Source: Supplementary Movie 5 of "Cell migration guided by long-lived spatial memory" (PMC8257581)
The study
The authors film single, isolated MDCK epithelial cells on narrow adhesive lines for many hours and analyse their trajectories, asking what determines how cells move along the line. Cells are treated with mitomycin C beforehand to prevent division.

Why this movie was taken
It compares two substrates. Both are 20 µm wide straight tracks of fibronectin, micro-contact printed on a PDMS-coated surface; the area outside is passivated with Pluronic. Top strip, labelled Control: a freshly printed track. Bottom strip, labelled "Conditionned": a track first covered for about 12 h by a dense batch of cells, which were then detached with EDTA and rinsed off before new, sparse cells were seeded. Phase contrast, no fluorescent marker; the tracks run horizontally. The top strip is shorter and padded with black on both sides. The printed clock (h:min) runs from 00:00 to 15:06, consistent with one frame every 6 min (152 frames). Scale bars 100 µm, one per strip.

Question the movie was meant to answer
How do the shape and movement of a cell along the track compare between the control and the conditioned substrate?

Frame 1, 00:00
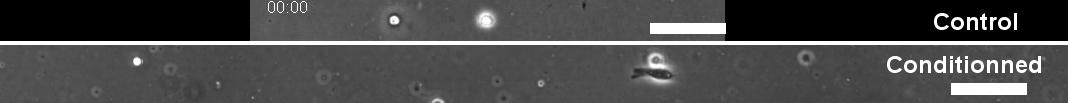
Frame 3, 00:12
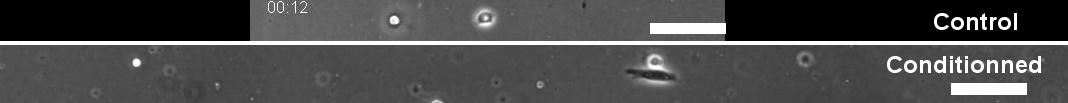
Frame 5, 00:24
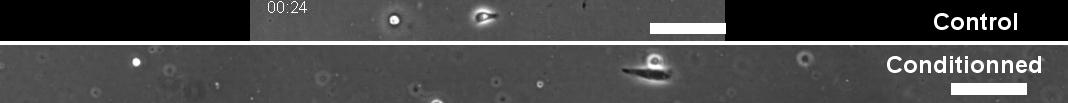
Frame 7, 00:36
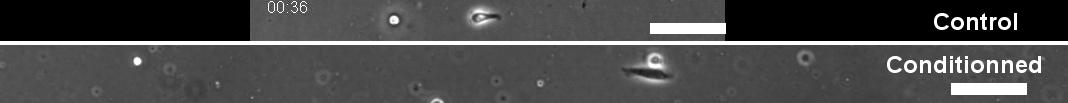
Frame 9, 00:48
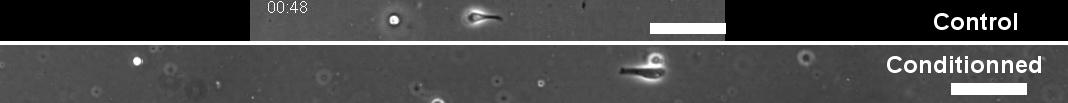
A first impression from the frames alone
The stretch touched during the first 2.5 h matches the later oscillation limits. Seen: before any regular shuttling, the spreading cell and its thin processes reach out first on one side (about 01:12) and then on the other (about 02:18-02:30), touching roughly 70 µm of track. Afterwards the outer edges of the shuttling cell stop within a few µm of those same two limits (for example 03:24, 03:48, 06:54, 07:18). At 12:54 a thin process again ends close to the old near-side limit. The range does not visibly widen over 12 h. Inference: early spreading may mark a territory, by secreted matrix or fibronectin remodelling, whose edges later trigger repolarisation. The surprise is that repeated visits to the edge barely extend it. A fixed turning distance set by cell size and polarity timing is the alternative.

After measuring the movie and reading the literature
Cell shuttles within stretch it touched early
On a fresh track this one cell kept turning back near the same two places for about 12 hours; on one side that matched how far it first reached, on the other it turned short of it, and by 67 hours the range had grown more than fourfold.

A single MDCK cell on a fresh fibronectin track shuttles back and forth. The first reader proposed that its turning places are the limits touched during the first 2.5 h, and that the range does not widen. Two tests that the claim needs, a many-cell comparison and matrix staining at the turns, cannot be run here, so cause is untested.

In the pixels the observation is half right. I tracked the outermost edges. Early on the cell reached 265.8 µm on the left and about 351 µm on the right. Later, 13 of 14 right turns fell within 5 µm of that limit. On the left only 1 of 15 did, and none re-reached it: turns began 18 µm short, were near 272 µm by 5.4 h and reached 269.7 µm at 10.8 h; three were 22-26 µm short. The left limit was set by a thin process as the cell reversed; the process at 01:12 was a trailing tail inside the range. 'Early spreading' is really the first two turns, so a match is partly automatic.

The range is flat for about 12 h (86.8 µm from 6 to 12 h). But the same cell, filmed for 68 h in another file, reaches a span of 110 µm at 20 h and 371 µm at 67 h. The territory is a temporary plateau. One other oscillating cell (Movie 3) keeps its limits within several µm for about 10 h and later expands, but its film begins with the cell already shuttling.

Fixed place or fixed distance? Three shortened runs still ended at 351-355 µm on the right (3 of 3), and right-turn position does not follow the previous left turn (slope -0.04, n=14). This favours a place. The reverse regression is weakly the other way (slope 1.14, r=0.26), and internal turns on well-covered ground (3 of 15 left turns) are not explained by an edge.

The paper supplies the likely mechanism: cells deposit a footprint and reverse where it ends, and tracks covered beforehand give persistent motion. It also plots what the reader noticed. Fig. 1e-g is evidently this cell, flat near 70-85 µm for about 20 excursions; the supplement notes a slope change at 70-100 µm and shows plateaus in some cells but immediate growth in others. I found no comparison of first reach with later turns; their marks start at about 3 h. Fig. 2 was read by caption only.

What is left is a left-right difference in one cell: ground touched by a thin process was not reused, ground reached by the broad front was. Movie 3 does not show it at that size.

Verdict: a real plateau, already plotted; 'first touch sets the wall' holds on one side of one cell and fails on the other.

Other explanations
1. Match by construction (about 60% for the specific 'early limit predicts later limit' claim): the early reach is the first two turns, so any stable amplitude gives a match; one cell, two limits, only one of which matches, no population null.
2. Fixed turning distance or polarity clock (about 20%). For: plateau amplitude about 80-82 µm and regular timing; internal turns; the paper leaves another origin open for RPE1 cells, whose amplitude does not grow. Against: 3 of 3 short runs in the clip end at the same right place; the conditioned-track result.
3. Cell-size-limited reach (about 25% as contributor to the end of the plateau). For: median length 33-36 µm in 2.5-10 h, then about 50 µm after 10 h; Movie 3's range grew after a stretched phase. Against: both may merely rise with time; does not explain fixed places.
4. Substrate defect at the limits (about 5%). For: faint particle near 343-345 µm. Against: later passed freely to beyond 470 µm; nothing similar seen at left.
5. Halo (minor): a rounded cell carries halo and a thin process does not, so the left shortfall is if anything underestimated; the small right overshoot of 0-4 µm is within possible halo error.

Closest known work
Nearest, opened: PMC8257581 (source): same cell, plateau plotted, same mechanism with conditioned tracks and matrix staining. Left as new: only the comparison of first reach with later turns, and its left-right difference, in one cell.
PMC7153896 (opened, passages): single cells on short printed microlanes turn at a printed boundary; period rises linearly with lane length, reversal time does not depend on it. The wall is printed, not self-made.
PMC10431708 (opening of abstract only): fibroblast-deposited tracks guide cancer cells as spatial memory.
PMC5436877 (opening of abstract only): model of matrix-signalling feedback on lamellipodia.
A later modelling paper on secreted footprints, recalled from memory, was not found and so was not compared.

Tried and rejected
Temporal-median background of the 15-h clip was contaminated by the cell and falsely pinned the edges; replaced by a uniform background, three thresholds. Regression of left turns on preceding right turns (slope 1.14, r=0.26) goes in the fixed-distance direction but is weak, as right positions hardly vary. Cumulative time at the turn edge was judged partly circular. Movie 4 tracking jumped between two cells and was discarded. Micrometre values of the static movie discarded: its bar appears twofold wrong. A population test from the Supp. Fig. 1 thumbnails was not attempted: too coarse.

